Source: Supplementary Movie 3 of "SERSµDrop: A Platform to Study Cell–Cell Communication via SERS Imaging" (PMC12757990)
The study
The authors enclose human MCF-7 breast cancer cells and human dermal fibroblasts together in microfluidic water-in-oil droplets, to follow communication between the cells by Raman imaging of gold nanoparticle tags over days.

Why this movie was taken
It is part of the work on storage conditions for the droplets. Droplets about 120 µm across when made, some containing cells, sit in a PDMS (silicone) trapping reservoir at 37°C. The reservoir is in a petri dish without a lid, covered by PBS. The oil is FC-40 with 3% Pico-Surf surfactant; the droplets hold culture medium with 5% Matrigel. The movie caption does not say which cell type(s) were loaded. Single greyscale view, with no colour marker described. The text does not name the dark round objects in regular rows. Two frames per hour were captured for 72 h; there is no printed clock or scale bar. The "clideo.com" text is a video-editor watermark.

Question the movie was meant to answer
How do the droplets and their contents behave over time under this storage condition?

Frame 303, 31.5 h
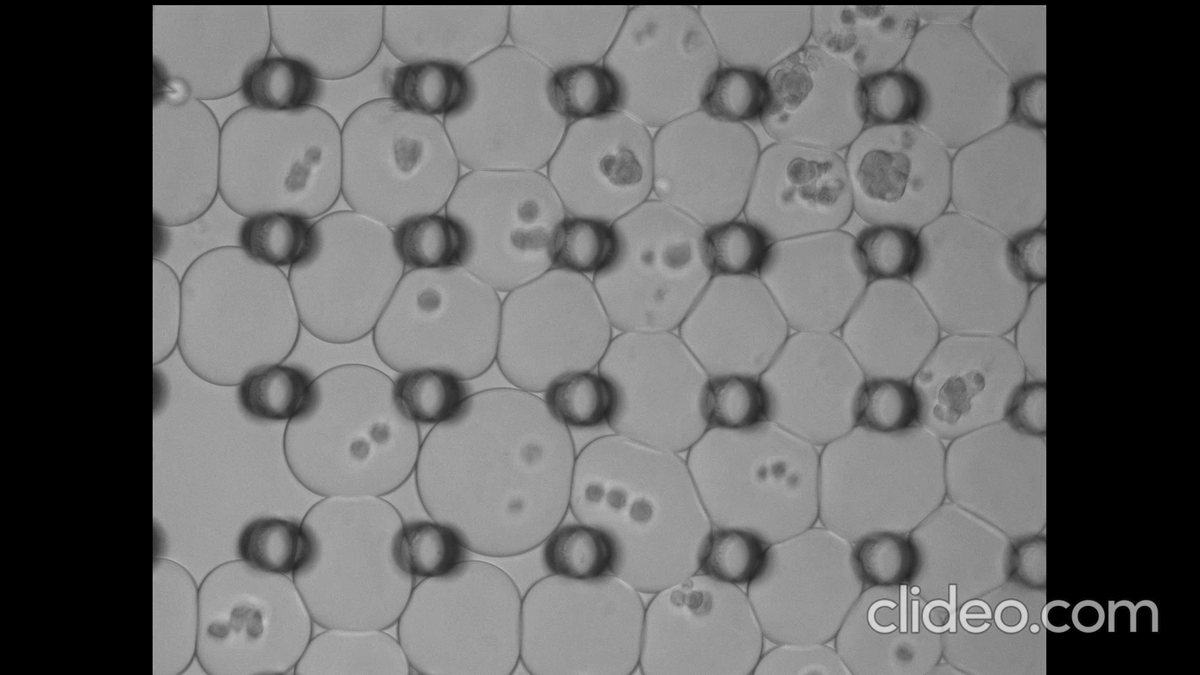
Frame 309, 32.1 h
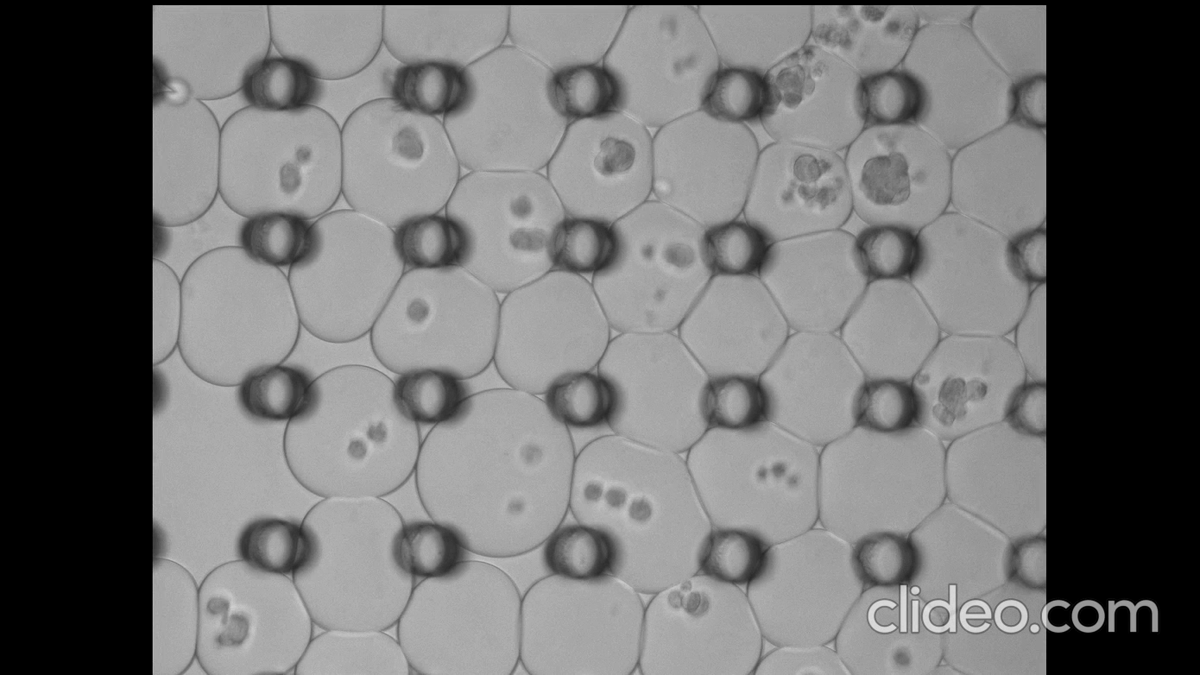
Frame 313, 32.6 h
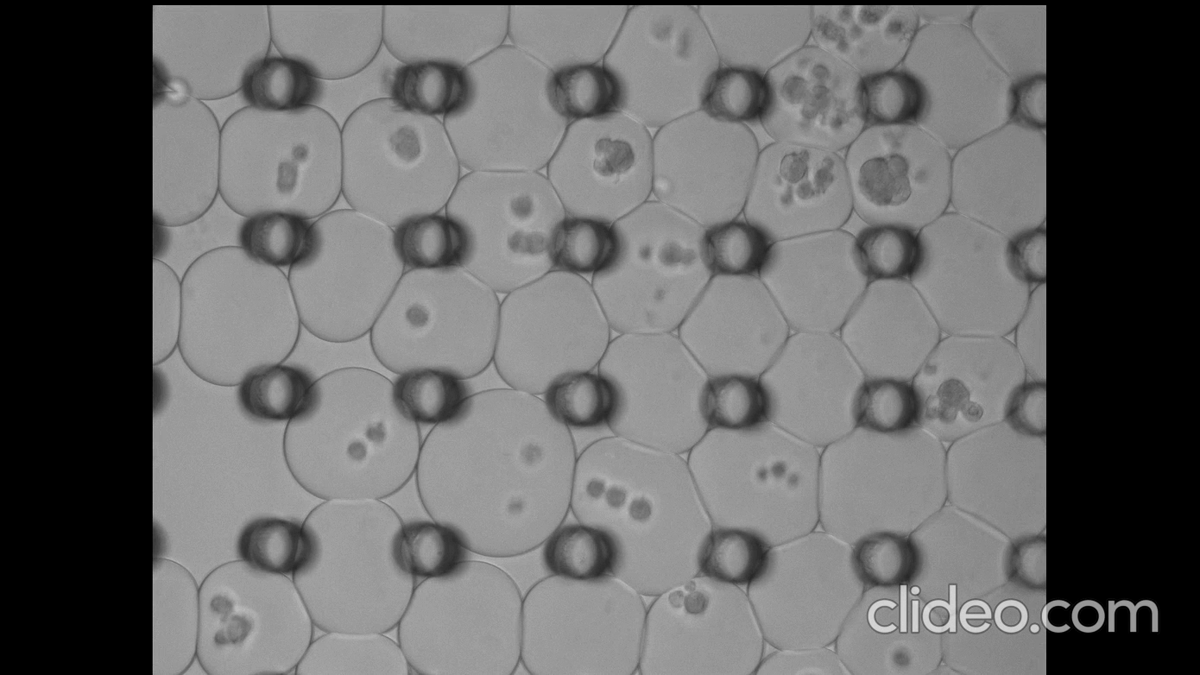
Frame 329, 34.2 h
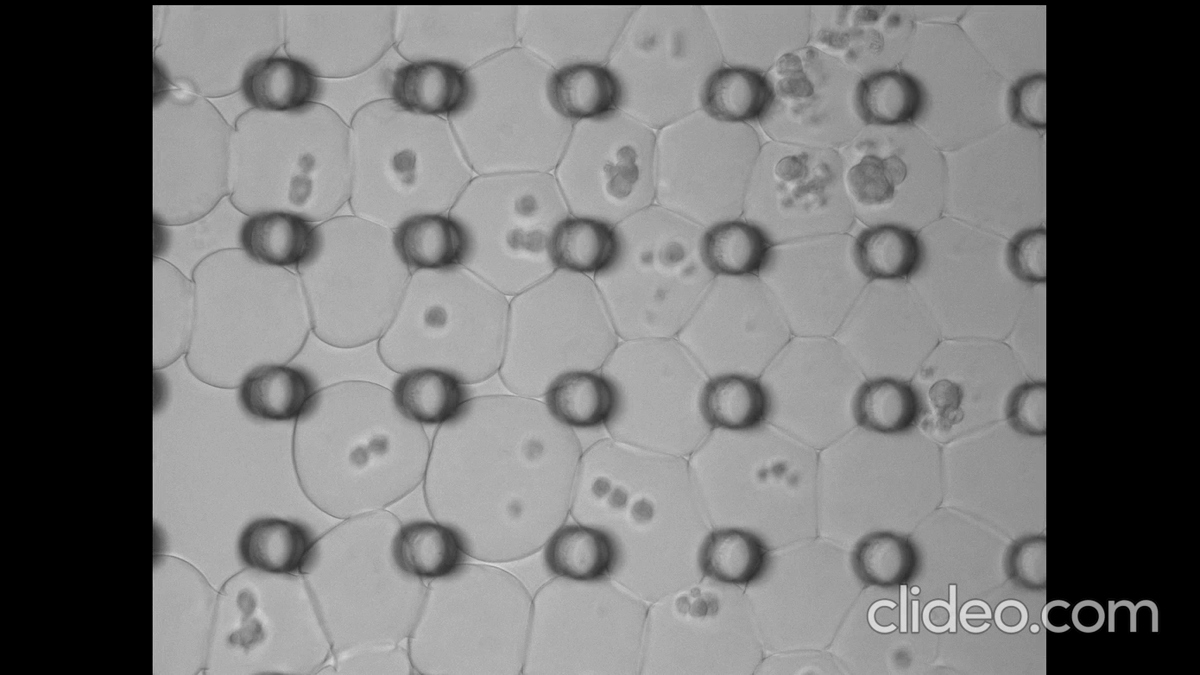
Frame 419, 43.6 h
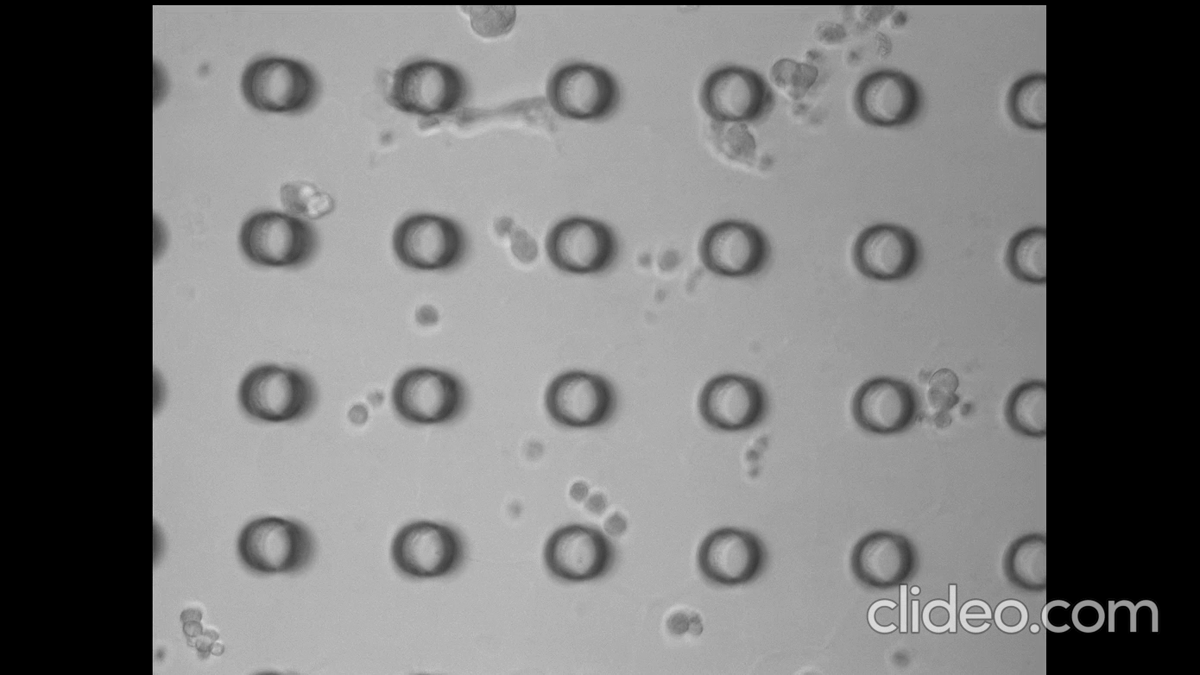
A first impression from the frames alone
A lobed aggregate becomes a tense strand between two posts, then recoils to one. Seen: the small aggregate elongates, spans two posts by about 40-41 h, thins through 45.2 h, and by 47.3 h is a clump at one post, with a small remnant near the other side. Inference: loss of the droplet wall may let adhesive cells or Matrigel bind PDMS and pull, as fibroblasts do in suspended gels. Passive stretching by a retreating oil interface followed by elastic recoil is equally possible. It is the strongest candidate here for force across a scale far larger than a cell.

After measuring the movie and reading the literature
Cell clump bridges two posts, then shortens suddenly
After the surrounding droplets broke down, one clump of cells out of about 17 stretched into a strand between two silicone posts for about five hours, then let go at one end and shortened towards the other post; whether the cells pulled or a fading liquid film stretched them is not known.

The cause of this event cannot be tested here: there is no cell label, no fixed or cell-free control and no inhibitor, and it happens once, in 1 of about 17 cell groups.

What is seen is clear. As the open-dish emulsion fails, a lobed clump jumps about 35 px to lie beside the third post between 38.1 and 38.5 h. Its right end stays there. Its left end advances at about 11-13 um/h until it meets the second post at about 40.8 h, making a strand 93-105 um long. At 45.2 h, within one imaging step, the left end moves 41 px to the right and then creeps further for about 3-4 h. Registration drift is 0.2 px or less.

Two details of the first reading change. The strand is thinnest at 41-42.5 h and re-thickens before it lets go. Nothing is lost at release: integrated darkness is 222 before and 221 after, and the small bodies near the second post had separated four hours earlier. One end detached; the middle did not break.

My leading account is ordinary cell mechanics, at about 45%: one or a few adhesive cells stick, extend, lose the weaker hold and retract. The rate and length suit a fibroblast (inference), and re-thickening while still spanning argues against a passively draining thread. A neighbouring clump is flattened against a post.

Several measurements go against it. The droplet wall under the clump falls in contrast from 0.059 to 0.014 between 37.5 and 39.1 h, exactly as the clump elongates. At the recoil step another three-cell group moved 18.8 px, while most others moved 2 px or less, and a trio changed brightness. Posts show no deflection beyond controls. Passive stretching by a fading film is therefore a close rival, at about 35%, although the walls fade in place and wall contrast elsewhere shows no jump. Matrigel recoil is less likely, since the authors describe that phase as liquid-like. Tension and force are not shown.

The paper uses this movie only for shrinkage and storage. The text, the supplement legends, Fig. 4 and Scheme 1 mention no bridging; Fig. S18, the storage comparison, could not be opened as an image. The nearest opened result is slingshot migration (PMC6414652), where adhesion failure at one end gives sudden recoil in many labelled cells. Only the setting is new here. It is a modest lead for anyone repeating the storage test with labelled, fixed and inhibited cells.

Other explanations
1. Passive stretching and release by a fading droplet wall or oil film, with passive recoil (about 35%). For: the local walls lose most of their contrast from 37.5 to 39.1 h, as the clump jumps and elongates; the right end meets a persistent wall remnant at about (560,150); wall lines begin to reappear about when it lets go, and another group shifts 19 px and a trio changes brightness at that step. Against: the walls fade where they are instead of visibly sweeping across the clump; wall contrast elsewhere has no jump at onset or release; the left end advances gradually for 2 h; the strand re-thickens before release.
2. Drift or rearrangement of a loose chain of cells by local flow (about 12%). For: freed bodies move left; a doublet moved about 9 px and another group about 11 px at the onset step, and one group 19 px at the recoil step. Against: isolated objects move 1.3 px or less at both steps; the strand returns rightwards; its right end is fixed.
3. Matrigel fibre or gel recoil (about 6%). The S17 legend says the cell-free phase is more liquid-like, G'' above G' on heating from 10 to 37 C; water loss could concentrate it.
4. Focus change, drift or splice (about 2%): drift 0.2 px or less; many objects unchanged.

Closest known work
Nearest: PMC6414652 (passages opened). Fibroblast-like cells stretch deformable fibres, adhesions fail at one end and sudden recoil moves the cell; needs contractility and adhesion. Same: slow extension, abrupt one-ended release. Different: many labelled single cells on engineered fibres with inhibitors. Left as new: only the setting, a clump between droplet-trap posts after the emulsion failed, n = 1.
PMC6863396 (passages opened): rear retraction in matrix is fast and contractility-driven; no clump or posts.
PMC5622085 (passages opened): human dermal fibroblasts on protein micropillars, citing work that cells bend contacted pillars; a word search for bridging or retraction found nothing.
PMC8460903 (extracts): keratocyte and fibroblast spheroids adhere to PDMS; no bridging in what was read.
PMC6190366 (extracts): breast cancer cells migrate 3-6 um/h in collagen droplets on chip, slower than the advance here.
PMC5001707 (search listing only): fibroblast-collagen microtissues; not opened.

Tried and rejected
Monotonic thinning to rupture: rejected. Remnant left by the recoil: rejected, separated at 41.2 h. Post deflection as force gauge: nothing beyond control posts, whose appearance also drifts.
My own earlier claim that neighbours were all still at recoil: rejected; one group moved 18.8 px. My earlier claim that adjacent walls simply stayed: narrowed; they stay in place but fade during onset.
Null test of step shortenings: among 1589 matched object-steps the 0.5 percentile is -31.8 px and the strand's is -31.1 px, so it is in the extreme tail, but the strand was not the largest. Eight of the listed changes of -32 px or more are at the field margin, in the crowded upper-right clump, or at a bottom-edge object; I take these for segmentation merges and splits but did not check each one.
Shape scan: no other strand in 31 images, though it splits the strand at its thinnest and masks posts. Automated tracking of the freed cell failed; inspected instead. Searches gave no direct match.

